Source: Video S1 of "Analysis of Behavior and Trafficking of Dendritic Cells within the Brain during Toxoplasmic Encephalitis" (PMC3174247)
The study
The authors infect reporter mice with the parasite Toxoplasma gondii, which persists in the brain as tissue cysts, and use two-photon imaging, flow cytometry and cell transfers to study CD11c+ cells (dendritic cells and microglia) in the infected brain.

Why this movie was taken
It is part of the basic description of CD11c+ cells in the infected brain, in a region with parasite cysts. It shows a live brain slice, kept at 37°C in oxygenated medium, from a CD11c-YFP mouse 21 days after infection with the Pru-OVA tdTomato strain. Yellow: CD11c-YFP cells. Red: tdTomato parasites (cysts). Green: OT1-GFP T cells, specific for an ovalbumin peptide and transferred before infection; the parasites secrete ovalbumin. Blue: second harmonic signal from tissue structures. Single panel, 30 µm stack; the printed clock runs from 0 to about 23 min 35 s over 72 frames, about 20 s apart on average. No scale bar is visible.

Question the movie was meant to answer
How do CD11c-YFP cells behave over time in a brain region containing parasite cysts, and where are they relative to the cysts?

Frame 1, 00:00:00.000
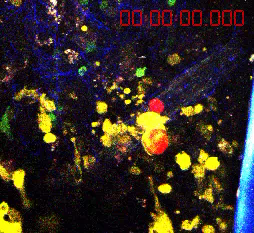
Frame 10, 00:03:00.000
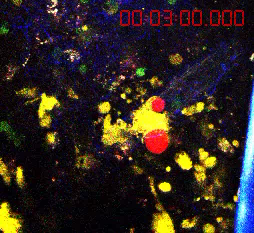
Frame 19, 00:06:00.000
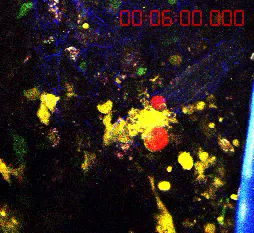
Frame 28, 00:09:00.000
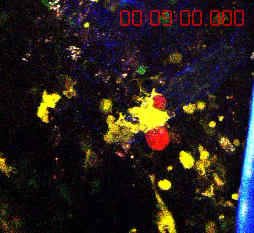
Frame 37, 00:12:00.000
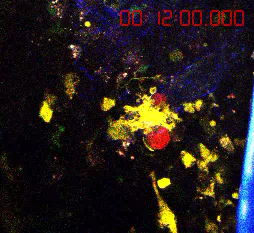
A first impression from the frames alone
A small tdTomato-positive speck seems to travel steadily past the cysts. Seen: from about 1:20 to 5:20 a faint, compact tdTomato speck appears at successive positions. They progress in one direction by roughly two larger-cyst diameters, while nearby CD11c+ cells stay put. The notes treat all parasite signal as static cysts. Inference: it could be a parasite or parasite material carried inside a motile, otherwise unlabelled cell, a released parasite, or loose debris. Established: chronic infection is dominated by cysts, but occasional cyst rupture and infected motile leukocytes are described in other work. Movement of parasite material outside cysts would matter for how ovalbumin reaches CD11c+ cells. The speck is faint and could be several unrelated specks, so confidence is moderate to low.

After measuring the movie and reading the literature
Parasite-coloured speck travels past brain cysts
In one live slice of infected mouse brain, a single speck with the same red colour as the parasite cysts pauses, turns and travels about two cyst-widths at the speed of a T cell in the same movie; it may be parasite material riding in an unlabelled cell, but no carrier cell could be seen.

The first reader saw a faint red speck moving past the cysts and was unsure whether it was one object. It very probably is, but it is one object in one slice. The speck appears at frame 2, stays put for about forty seconds, steps right, reverses, then runs left about 53 pixels and vanishes after frame 18. That is a little over two diameters of the larger cyst. The field shifts by about 2 pixels in this time and landmarks by 1-4. A strict red detector holds it in 11 of 17 frames; two frames are lost among bright yellow cells. With static granules suppressed it is the best moving track in 72 frames, with 9 supporting frames against at most 4 in 200 shuffles. A looser first version of this test failed.

In its 8 stronger frames, the speck's colour matches the tdTomato cysts and not the pinkish granules. Weaker frames are less pure, and the red detector favours pure frames, so colour is good but not independent evidence. The speck is about a fifth of the cyst's width; there is no scale bar.

What moves it is untested. Its path speed, 14.4 pixels per minute, is close to the 15.6 of one OT1-GFP T cell in the same movie. The paper gives about 10 µm/min for such T cells and under 2 for CD11c+ cells. In living brain, lone parasites were found to creep at 1.4 µm/min and fast carried vacuoles to move at 6.3. A passenger in a motile cell is the best reading, at about 55%. Against it, no carrier is visible: green around the speck is 3 grey levels where a dim T cell gives 51. Any carrier would have to be unlabelled. The speck is also as fast as or faster than published carried parasites, and infected cells were reported slower than uninfected ones. A self-propelled parasite, host material in a phagocyte, or drifting debris remain possible. Neither visible cyst is seen to empty.

The source paper shows small red bodies outside cysts in Fig 1G, but the passages I read do not describe their movement. The nearest paper opened, PMC9765297, already shows parasite transport by motile cells in acutely infected brain and says second-hand that T cells traffic parasites in chronic brain. None of the four other movies can test repetition. What is left is one clear, unremarked track: a candidate new example of a known behaviour. Nothing here tests antigen delivery.

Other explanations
1. Parasite-derived red material (dead parasite or host remnant) inside an unlabelled phagocyte: included above as carried material; the data cannot split live from dead. Red material of host, non-parasite origin in a motile cell: about 13%. For: moves like a cell. Against: colour differs from the granules measured.
2. Free parasite moving by itself: about 20%. For: size, colour, no visible carrier. Against: singlets in brain are reported at about 1.4 µm/min and confined; the track is longer and straighter. Textbook surface gliding (around 1 µm/s, established, not checked here) is faster than this, so speed alone does not exclude it, and scale is unknown.
3. Loose debris drifting in perfusate or at the cut surface: about 9%. Against: pause and reversal, still landmarks, tdTomato-like colour. Not excluded, since the slice is perfused.
4. Two or more unrelated specks or noise: about 3%. For: gap at f11-12 and 6 of 17 frames below the strict threshold; a check test failed. Against: 9 supporting frames versus at most 4 in 200 shuffles, kymograph diagonal.
5. Slice drift: under 1%.
Source: release from either visible cyst has no support. The speck is first seen about 68 px (about 5 cyst radii) from the larger cyst, and neither cyst is seen to empty over f1-19.

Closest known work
PMC9765297 (opened, passages read) is the nearest. Same: two-photon imaging of tdTomato type II T. gondii in mouse brain, with red parasite material moved through parenchyma inside motile cells, some labelled CD45+. Differs: 5-9 days after infection, cranial window, vacuoles of two or more parasites, many tracks. It also states that explant imaging identified T cells trafficking parasites during chronic infection; this is second-hand, because the reference numbers given (39, 40) list other topics and I did not open the primary paper (from memory Schaeffer et al. 2009, a lead only). What is left as new: one further candidate track at day 21 near cysts, in a movie not described in that way.
PMC4446200 (opened, passages read): infected NK cells hypermotile in lymph node; different organ and early infection.
PMC6436526 and PMC11934331 (search openings only): infected microglia hypermigrate in culture; bradyzoite motility.

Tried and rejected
Loose red detector with shuffling: failed to separate real from shuffled order, replaced by a ratio detector with static suppression; the choice was made after seeing the failure. Any-colour moving-speck search: tens of thousands of chance tracks, so it gives no information on drifting debris. Co-moving green, yellow or dark halo: none found, with a dim T cell as positive control. Track beyond f18: lost. Red-object counts in S3-S5: unusable for parasites.

